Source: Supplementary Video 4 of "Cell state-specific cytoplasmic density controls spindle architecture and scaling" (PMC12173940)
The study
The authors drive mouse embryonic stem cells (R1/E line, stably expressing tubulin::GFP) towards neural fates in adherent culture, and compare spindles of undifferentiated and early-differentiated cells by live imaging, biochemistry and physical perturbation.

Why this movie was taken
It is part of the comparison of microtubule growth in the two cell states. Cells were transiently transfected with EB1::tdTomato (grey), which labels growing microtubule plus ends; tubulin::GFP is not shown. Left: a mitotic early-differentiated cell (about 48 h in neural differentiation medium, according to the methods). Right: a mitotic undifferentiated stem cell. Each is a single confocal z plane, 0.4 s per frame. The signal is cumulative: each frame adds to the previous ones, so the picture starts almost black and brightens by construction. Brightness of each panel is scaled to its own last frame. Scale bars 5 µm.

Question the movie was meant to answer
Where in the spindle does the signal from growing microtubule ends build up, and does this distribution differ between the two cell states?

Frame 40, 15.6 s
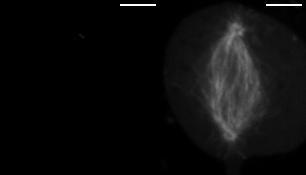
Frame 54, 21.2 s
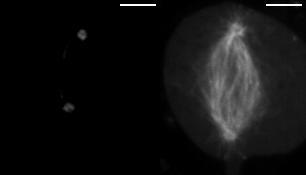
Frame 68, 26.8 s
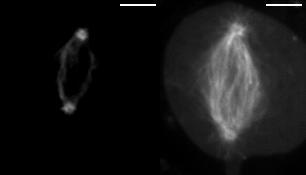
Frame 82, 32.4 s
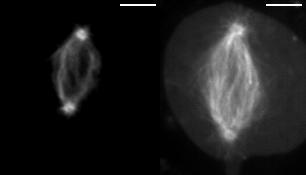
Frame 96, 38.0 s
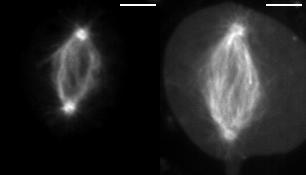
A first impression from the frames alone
EB1 in the early-differentiated spindle builds up in a steep pole-to-interior order, and the order of appearance gives a rough ranking free of clipping. Seen: poles appear at 14.8-16.0 s, flanks at about 20-27 s, interior strands from about 26 s and cytoplasm at about 39 s. In the stem cell, poles and body gain together and the strongest fibres rival the poles. Inference: if each site gains EB1 at a steady rate and the black level is fixed, its strength goes as one over its crossing time. The first pole is then about 2.9 times the black level, the first flank about 2.1 and the interior about 1.6. Taking the final background as black, flank/pole is about 0.6 and interior/pole about 0.3, within the upper limits from the clipped last frame (0.75 and 0.40). This supports growth or EB1 retention shifted toward the centrosomes, but it is one cell per state and one plane.

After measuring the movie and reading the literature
Growing-microtubule signal concentrates at poles after differentiation
In the one early-differentiated cell shown, the signal from growing microtubule ends is more biased towards the spindle poles than in the one stem cell shown (by about 1.6 to 2 times on local brightness ratios); the source paper already reports this shift in many cells, and the slow "poles first" appearance comes mostly from how the picture was darkened.

Two claims must be kept apart: an order in time and a pattern in space.

The order is visible in 1 of 1 differentiated cells. Both poles emerge first (frames 37, 41), then strands (55), interior (69), cytoplasm and background. The delays are not biology: each pixel is a running sum minus a black level near the whole-movie background, so dim sites emerge late. A 20 s sum in Fig. 2f, apparently of the same cell, shows all sites together. The stem panel has a lower black level, so part of the difference between panels is display.

Ranking sites by crossing is nevertheless sound. Without clipping, strands/pole is 0.54 and interior/pole 0.28 above cytoplasm in the differentiated cell, against 0.87 and 0.58 in the stem cell. Late frames agree (0.68 and 0.32 against 1.11 and 0.61). Video 3 is the same stem cell (r = 0.999), which makes a matched-display simulation possible: its spindle then emerges at 35-38, 40 and 48, more tightly than the differentiated one.

Some results go the other way. The paper-style min-max profile does not reliably separate these two cells, and one stem pole is as biased as the differentiated ones. With background subtraction the profile gap is small and nearly vanishes over wide strips. Top-pole gain falls while the bottom pole holds, so focus or movement may contribute. Enrichment per area within 1 um of the poles is about 3.4 against 2.3, less than twofold. The claim is therefore limited to this pair, one plane each.

The mechanism is untested in the movie. My comet-fluctuation test failed its control. The paper supplies populations: EB1 pole fraction in 158 stem and 98 differentiated cells, and a higher astral:bulk comet ratio, with larger centrosomes. Its Supplementary Table 1 adds a caution: astral comets are 12 and 13 overall, while bulk comets fall from 54 to 43; at matched volume astral comets are 10 and 13. Much of the overall ratio shift thus comes from fewer bulk comets. Some EB1 held at the centrosome, as AKAP350 work in MDCK cells permits, remains possible.

The finding is in the source paper, down to the video's title. What is left is a quantitative reading of one pair and a warning that the two panels have different black levels.

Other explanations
(a) Display alone explains the ratio difference: about 0.05. For: black levels differ. Against: unclipped, background-subtracted and matched-display comparisons keep it.
(b) Focus, plane or cell choice: about 0.3 as a contributor. For: top-pole gain falls while the bottom pole holds; one stem pole matches the differentiated poles on min-max profiles. Against: the contrast holds in the late window.
(c) EB1 held at the centrosome: about 0.3 as a contributor. For: Supplementary Table 1 lists almost equal astral EB1 comets, 12 +/- 4 in ESCs and 13 +/- 4 in DIF, with bulk comets 54 and 43; PMC5668257 reports AKAP350-dependent EB1 at mitotic poles without a significant change in astral microtubule number. Against: at matched volume astral comets are 10 against 13 and fixed astral microtubules 9.2 against 16.9; fewer bulk comets alone raise the polar share.
(d) Shorter spindle crowding comets at poles: about 0.2 as a contributor; 73 against 95 px. Not tested.
(e) Bleaching: the stem spindle falls from 125 to 77 over Video 3, which biases crossing times; common-window ratios largely avoid it.

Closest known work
PMC12173940 (source, opened; nearest): same experiment, conclusion and apparently same cells, with populations. Left as new: only the unclipped strands/pole and interior/pole ratios and the warning about unequal black levels.
PMC4112548 (opened at passages): astral microtubules reaching the cortex change between proliferating and neurogenic mouse progenitors (21.65 to 16.70, falling); no summed EB1 in the passages read.
PMC5668257 (opened): AKAP350 recruits EB1 to mitotic poles in MDCK cells; bears on retention, not on differentiation.
PMC11252449 (opened at passages): EB1 and pericentriolar asymmetry between the two poles of RPE1 spindles, not between cell states.

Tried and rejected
Slope x crossing time as a check on one fixed black level: not constant, so increments and the background crossing were used. Simulation with Video 3's own background as black (crossings 11, 11, 12, 14) had an unmatched offset and was replaced. Paper-style min-max fraction: no reliable separation, and strongly dependent on start point. Comet fluctuation at poles: control failed. Hollow pole centre as evidence for comets: a dip at the top pole in frames 40-50 only, not at the bottom pole, with a wandering peak and thresholding, so no conclusion. Corrected from my first draft: the late window does not weaken the strand contrast (0.68 against 1.11); "twice as biased" was too strong; and overall astral comet numbers barely rise.

